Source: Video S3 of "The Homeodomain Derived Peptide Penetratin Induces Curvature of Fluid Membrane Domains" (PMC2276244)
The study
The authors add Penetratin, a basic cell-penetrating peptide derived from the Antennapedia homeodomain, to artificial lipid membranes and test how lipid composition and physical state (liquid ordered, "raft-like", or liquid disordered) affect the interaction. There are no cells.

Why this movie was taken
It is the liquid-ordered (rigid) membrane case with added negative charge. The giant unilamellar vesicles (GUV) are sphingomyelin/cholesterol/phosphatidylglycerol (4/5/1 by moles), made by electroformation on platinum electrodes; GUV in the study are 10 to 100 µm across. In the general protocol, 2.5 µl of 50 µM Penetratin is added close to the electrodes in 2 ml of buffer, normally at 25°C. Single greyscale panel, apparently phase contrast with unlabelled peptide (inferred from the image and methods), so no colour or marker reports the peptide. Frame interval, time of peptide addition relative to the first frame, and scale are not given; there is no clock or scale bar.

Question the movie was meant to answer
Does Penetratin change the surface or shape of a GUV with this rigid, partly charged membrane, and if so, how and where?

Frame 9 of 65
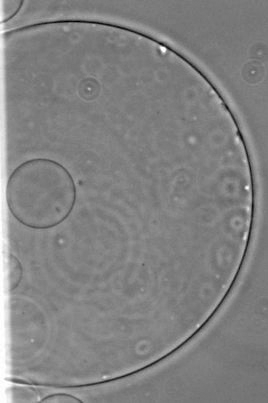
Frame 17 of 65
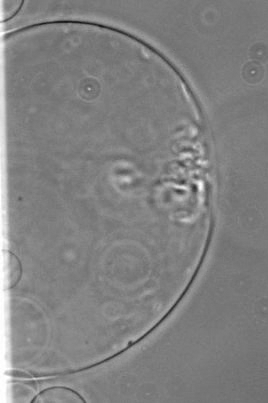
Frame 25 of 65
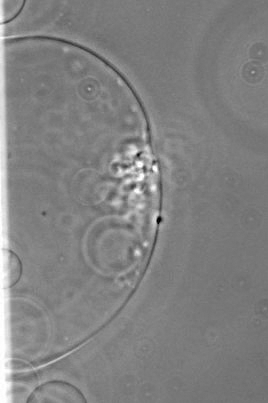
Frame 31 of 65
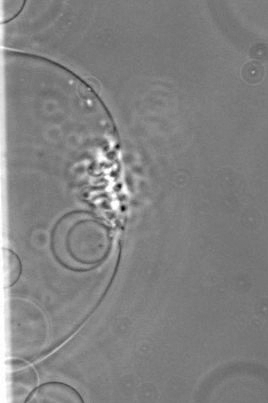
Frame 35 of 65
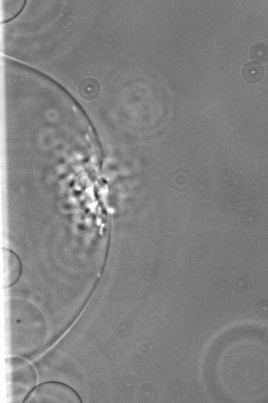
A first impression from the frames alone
The apparent shrinkage may be partly a vesicle of nearly constant radius being drawn behind the electrode. The notes treat the falling pole depth as lost lumen. My rough circle estimates from pole depth and visible chord give a contour radius that dips only about a tenth in the middle (frames 25-31) and is back near its starting value by frames 39-51, although depth falls by more than three quarters. A sphere of fixed radius sliding out of view gives almost the same late chords. At onset (frames 9-15) the small round vesicle near the electrode moves toward the electrode by about as much as the pole retreats, as expected for translation. A sealed vesicle compressed against a fixed base should hardly move it. A cap flattening on a pinned base is the main alternative, and the mid-movie dip suggests a mixture. Rim bodies converging on the cap still show real membrane inflow. The amount of leakage and of consumed area could therefore be much smaller than the notes say.

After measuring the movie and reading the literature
Vesicle collapse is part shrinkage, part sliding away
In this one vesicle, the visible outline retreats behind the wire it grew on by a mixture of real narrowing, lopsided flattening and apparent movement toward the wire, so the visible loss cannot be read as volume lost, nor explained by a sphere of constant size sliding away.

What cannot be tested comes first: this is one vesicle, with its other side hidden by the electrode. Leakage, hidden volume, rotation and pulling are not observable, and the paper's other two movies show a different membrane and no collapse.

The question is whether the vesicle loses volume or mainly slides from view at constant radius. Before onset the outline is a still, nearly perfect circle. Then the outer pole retreats. The first reader's rough radii hold up: the best circle shrinks by about a tenth near frame 29 and passes its starting value again near frame 41. It does not settle there. Visible volume follows a sliding sphere surprisingly well, and that sphere fits frames 39-43 well. The inner vesicle moves toward the electrode about as far as the pole at onset. All this favours sliding.

The shape does not. Between frames 17 and 30 a fixed-radius circle misses by 5-7 px. The cap-side flank tightens, and the vesicle's height falls while both extremes are in view. As a control I shifted the frame-9 outline by the same distance and refitted it: the real upper flank was tighter in all 52 comparisons, 13 frames by 4 cut-offs. The control drifts after frame 31, so I lean on earlier frames. The top of the outline does not move at onset, a rim body goes the other way, and a nested vesicle moves about 14 px as the pole retreats about 64.

Simple shrinkage fails as well. A fixed-centre sphere, a sphere against a fixed hidden wall and a pinned cap all fit poorly. The fitted centre moves toward the electrode, but its share of the retreat is 38-80% by model, and 25% by the top apex. I therefore claim a mixture and no single share. Membrane being consumed by the cap while the body settles on its base is inferred. Rolling or flow could supply part of the apparent movement. If the hidden part completed a sphere, frame 31 would hold about 64% of the starting volume, against 28% visible; that is an illustration only.

The paper reports grape-like vesicles and collapse without measuring them (Figure 2; Figure 4, a check, shows only small vesicles). Nearest, RW16 gradually reduces vesicle size while forming internal lipid aggregates, and silica uptake shrinks vesicles. What remains new is modest: visible depth beside an electrode is an unsafe measure of lost volume.

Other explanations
Events counted: 1 vesicle for each.
1. Fixed-radius sphere drawn behind the electrode, alone: about 5%. For: visible-volume curve; inner vesicle at f9-15; good fit at f39-43. Against: rms 5-7 px at f17-30, height falls, upper flank tightens, top apex still, ring slow.
2. Cap flattening on a fully pinned base, alone: about 8%. For: lower edge point moves only 24 px to f35 (381 to 357). Against: upper edge point moves 36 px by f35 and 76 by f47; pinned rms 8-13 px at f15-35.
3. Sphere shrinking at fixed centre or against a fixed wall, alone: about 2%; both fail in a check unless the hidden shape is not spherical.
4. Flow or out-of-plane rolling as the main cause of the apparent sliding: about 15%. For: inner vesicle also moves down and out of focus, free vesicles drift later, upper and lower sides differ. Against: electrode vesicles move only a few px. No test separates it from pulling.
5. Focus change: line contrast flips on the lower flank and could shift it a few px; too small for a 50-80 px change in upper-flank radius.

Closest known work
PMC1790702 (opened passages) is nearest: same laboratory-style protocol and electrodes; peptide RW16 makes lipid aggregates inside PC/PG GUV and "a gradual reduction of GUV size". Same: internal aggregation with size loss. Differs: peptide, fluid membrane, penetratin there left vesicles intact; no separation of shrinkage from displacement found.
PMC2276244 (opened passages, source): same event, called collapse, unmeasured.
PMC4311713 (opened passages): silica uptake consumes membrane; vesicles shrink with over 50% area loss, so inner medium must escape. Differs: agent; size from cross-section at fixed focus.
PMC3012702 (opened passages): penetratin and phospholipids; only an introductory GUV passage was returned, no collapse.
Left as new: only the measured mixture of flattening, narrowing and apparent displacement in one electrode-attached vesicle. Searches 21-28 and 32 did not show a match; this is an open subset only.

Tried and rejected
A check stopped with an error after f31 because apices left the field; bottom-apex values after f17 are unreliable. The first ring track jumped to the cap and was discarded; the second was guided by hand-read positions. Circle fits after f45 and the ellipse split after f31 were discarded; the rigid-shift control shows the axes and upper flank become ill-determined. A single translation share of "about half" was dropped: definitions give 25-80%. Visible volume assumes rotational symmetry though the outline is lopsided. Stage drift rejected. The lower flank's radius is sensitive to its cut-off at f25 (195-223).

